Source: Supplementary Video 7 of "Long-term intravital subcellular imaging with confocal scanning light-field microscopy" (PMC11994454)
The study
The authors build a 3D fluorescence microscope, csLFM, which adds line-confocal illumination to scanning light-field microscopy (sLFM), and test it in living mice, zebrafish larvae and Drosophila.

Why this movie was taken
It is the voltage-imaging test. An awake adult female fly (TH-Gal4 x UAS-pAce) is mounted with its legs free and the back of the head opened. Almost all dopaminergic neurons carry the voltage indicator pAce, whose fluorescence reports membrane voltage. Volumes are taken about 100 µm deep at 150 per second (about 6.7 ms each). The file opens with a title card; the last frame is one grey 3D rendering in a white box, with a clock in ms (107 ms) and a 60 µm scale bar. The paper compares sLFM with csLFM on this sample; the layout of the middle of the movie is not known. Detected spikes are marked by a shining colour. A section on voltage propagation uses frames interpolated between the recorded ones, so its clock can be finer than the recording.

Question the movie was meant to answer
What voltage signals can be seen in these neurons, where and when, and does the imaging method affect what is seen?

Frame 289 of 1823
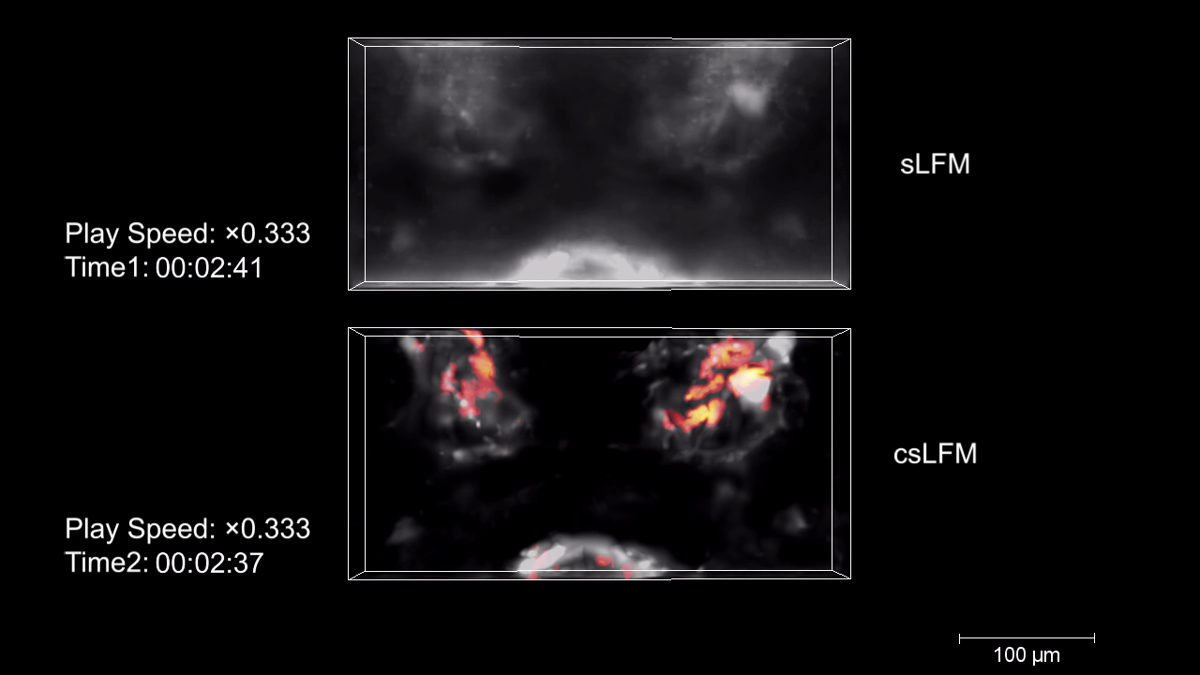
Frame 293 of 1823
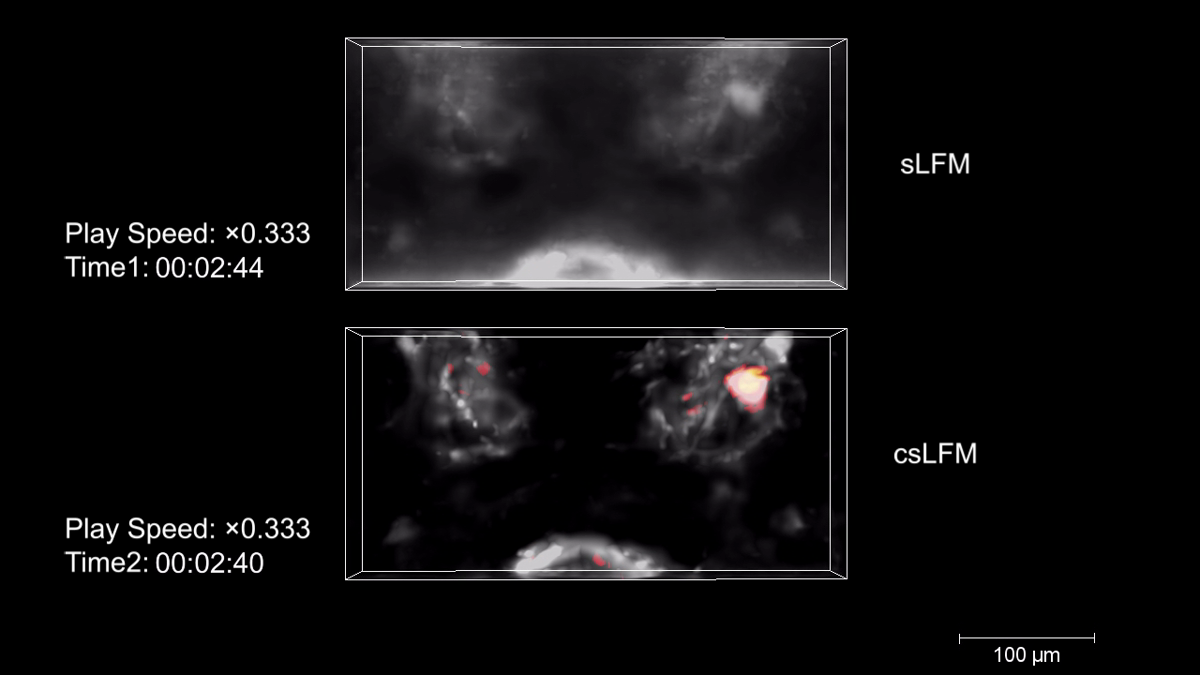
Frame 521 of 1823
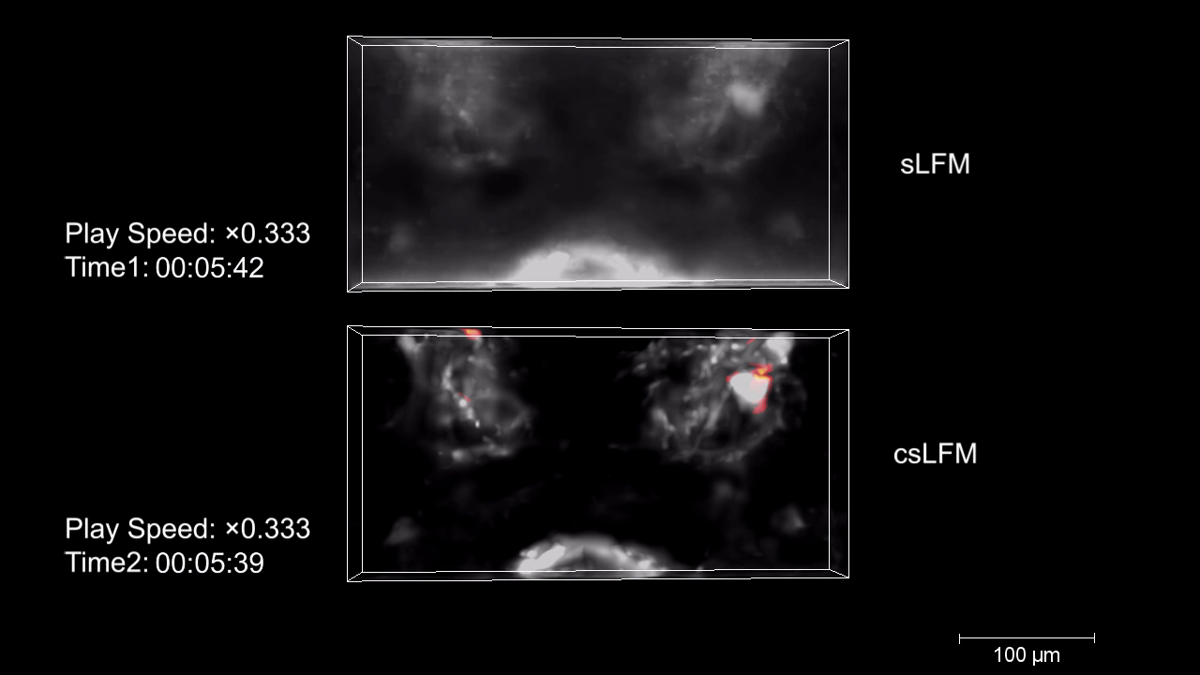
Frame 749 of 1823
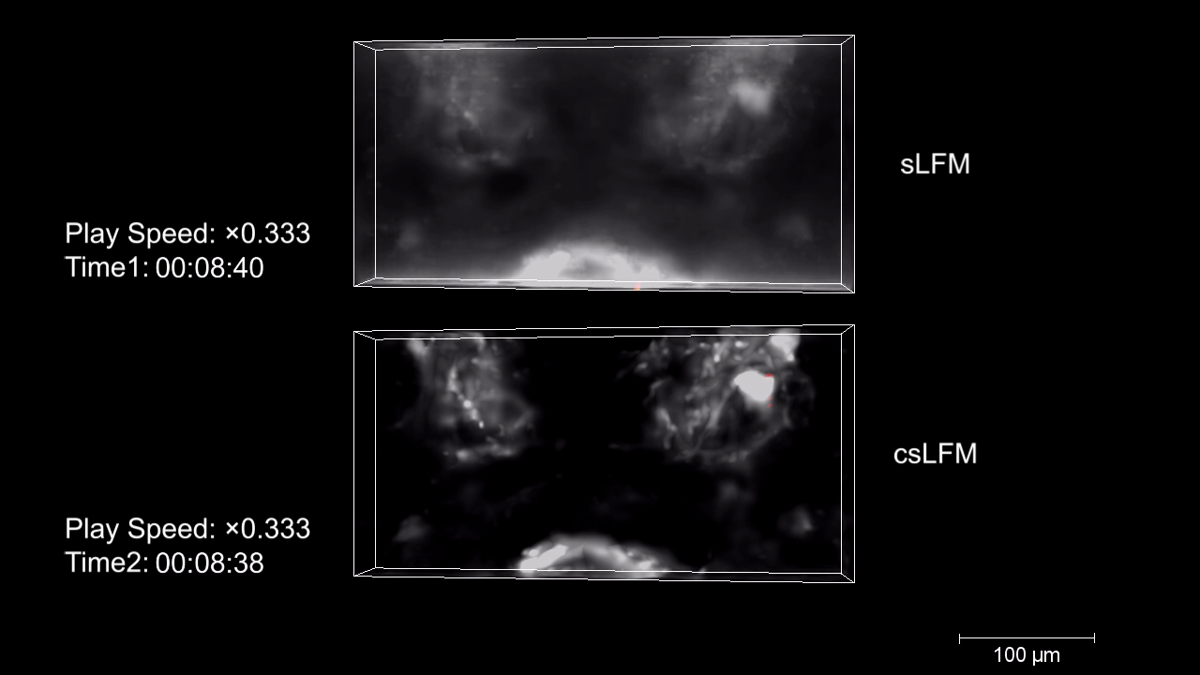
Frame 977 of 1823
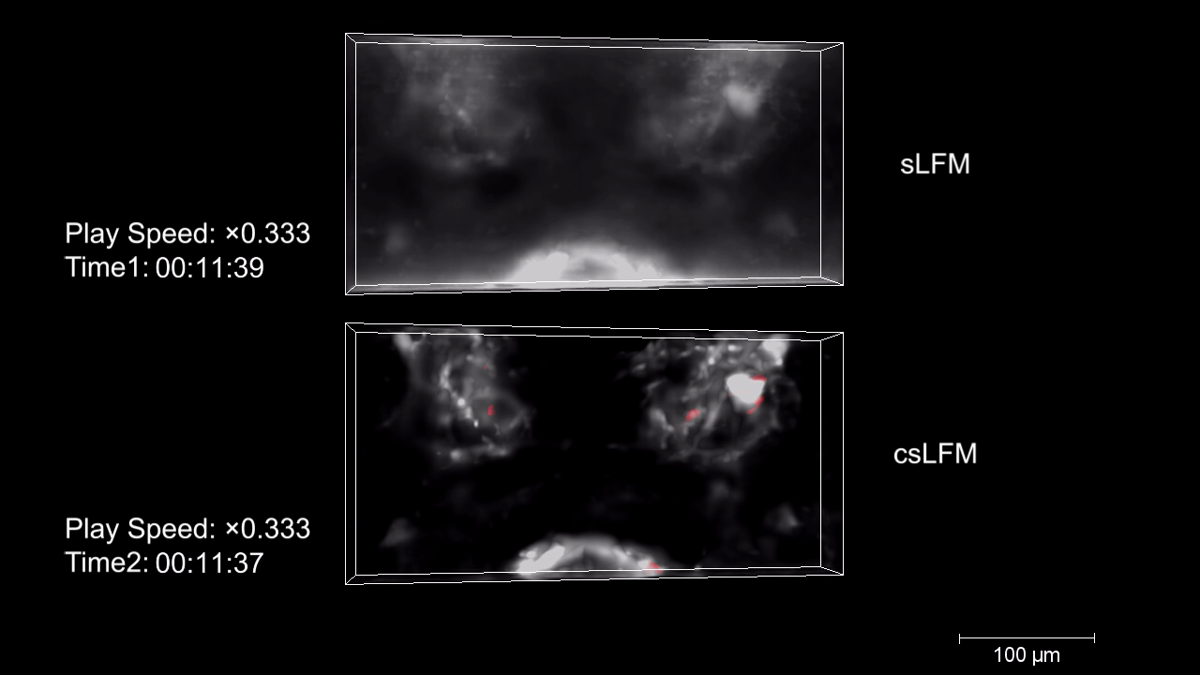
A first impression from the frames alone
One small neurite junction is a recurring hot spot that can be marked while the mass is almost silent and outlasts it in the magnified event. Seen: a spot at about the same place relative to the mass is strong in the bilateral event (2:37) and remains as a speck at 2:40. It appears as a small solitary mark at 10:22 with the mass clear, and again near there at 11:37 with only rim specks on the mass. In the magnified event it becomes the strongest neurite site at 65 ms and is still marked at 79 ms. The notes treat the junction only as a late site in the magnified event. Inference: this may be one functional compartment. Known: in fly unipolar neurons spikes usually start along the neurite, away from the soma, so a spike-initiation zone or dense input zone is a creative but testable reading. Matching of position across views is by eye.

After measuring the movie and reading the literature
A fly neurite patch recurs, seldom alone
In one fly brain movie, one small patch of dopamine-neuron fibre is marked as electrically active in 21 of 314 sampled frames, more than equally bright fibre elsewhere, but it is almost matched by a second patch, usually flashes with the neighbouring bright body, and is marked with no other colour mapped around it in only one frame.

Raw traces, depth and cell identity, which the claim needs, are not available, and several tests came out against it. What survives is narrow: in one fly, one neurite patch (J) is marked unusually often.

The movie shows dopaminergic neurons carrying a voltage indicator, with suprathreshold peaks coloured. I registered 314 overview frames and mapped the colour. J is marked in 21 of 314 frames, 17 episodes; 41 equally bright, non-overlapping sites reach at most 10. Chosen in the second half, J still exceeds all matched sites in the first, 12 against 10. So the recurrence passes the reader's own test.

It is not a single hot spot. The first half and the mass-active frames pick an upper neurite instead, and the overall difference, 21 to 18, is not resolved. Nor is J independent: its region is marked in 20 of 137 mass-active frames and 8 of 161 silent ones (p=0.005), and 12 of 30 marks coincide with upper neurites against 1.7 expected. Of the eight silent frames, only 881 has no other colour in the mapped right-lobe field. Spots at 881 and 977 lie about 7 µm apart, so one structure is not established. In favour of a partly separate source, 8 of 11 lower-neurite blobs in mass-silent frames lie at J, where J outranks the upper neurite.

In the one magnified event, the strongest late spot lies about 9 µm from J's overview maximum and partly overlaps it at 79 ms. The upper medial neurite lights at about 20 ms and J at 38-43 ms. Other sites also persist at 79 ms. The excess over the mass is one or two recorded volumes, smoothed by spline interpolation. The order argues against initiation at J, from one event.

The paper colours peaks above 2% after median subtraction. Such a threshold can make weak shared events look local, and dense labelling lets different cells contribute. I favour shared activity with position-dependent detectability (65%, inference). A compartment, input zone or separate branch remains possible; initiation is unlikely; the mechanism is untested.

Fig. 6 traces a left region and the mass, not J; Supplementary Table 1 gives only settings. Nearest known is the same group's VsLFM paper, with a 2 ms delay between parts of one dopamine neuron. New here is only the recurrent patch, in one fly. Repeats were not testable; the sLFM panel marks the region in 2 of 314 frames.

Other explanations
1. Local compartment, dense input zone, or another cell's branch at J (about 20% together). For: 8 of 11 mass-silent lower-neurite blobs; J is the top site in silent frames. Against: 1 of 8 such frames is strictly solitary; spots spread over 7 µm; 12 of 30 J-region marks coincide with the upper neurites; depth and cell unknown.
2. Spike-initiation zone at J (about 3%). For: general precedent only; a model places initiation far from the soma in a fly motoneuron. Against: in the one resolved event the upper medial neurite lights at about 20 ms and J at 38-43 ms, J peaking at 55-61 ms after the mass at about 50 ms (interpolated from 6.7 ms volumes). Overview correlation is greatest at zero lag (0.143, null 0.130), with no usable lead at 53 ms sampling.
3. Noise, motion or reconstruction artefact (about 12%). For: virtual scanning network and wavelet denoising, weak solo marks. Against: survives a stricter colour threshold (12 frames at the highest) and co-occurs with other neurites above chance. Not excluded without raw data.

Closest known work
Nearest, opened: PMC10172145 (VsLFM): same group, pAce in sparsely labelled PPL1 dopamine neurons at 500 volumes/s; peak-time maps through axon branches and dendrites and a 2 ms delay between two regions of one neuron. Same: subcellular timing differences of voltage spikes in fly dopamine neurons. Left as new: only a recurrent patch in one densely labelled fly, sometimes marked while the bright mass is not.
PMC6395010 (opened): TH-Gal4 light-field components match processes of one or two cells; spike-like voltage signals in TH plus DDC flies. Differs: slower probes, no such site in the passages read.
PMC4433181 (opened): distal spike initiation in a fly motoneuron model. Differs: other cell, model.
PMC7456658 (opened): light-field voltage imaging in mouse slices. Method precedent.
PMC7541083 (abstract only): localized calcium activity in a fly interneuron.

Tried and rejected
- First mass measure (red minus blue) missed white-hot frames such as 149 and called 285 silent; replaced by core pixels, which strengthened J-mass coupling.
- First brightness-matched comparison included sites overlapping J (median 7.5, maximum 22); replaced by non-overlapping sites (median 4, maximum 10).
- Lag test: r 0.14 at zero, 0.11 at +53 ms, 0.08 at -53 ms, null 97.5% 0.13; cannot order.
- First alignment of the magnified view (mass centre, fixed scale) replaced by grey affine registration, correlation 0.98.
- Unregistered left-lobe map shows several local maxima; local maxima are common, but it is not a strict control.
- Clock fits seconds:1/60 s (inference), so '2:37' and '2:40' are about 50 ms apart and the later speck need not be the same spike's tail.

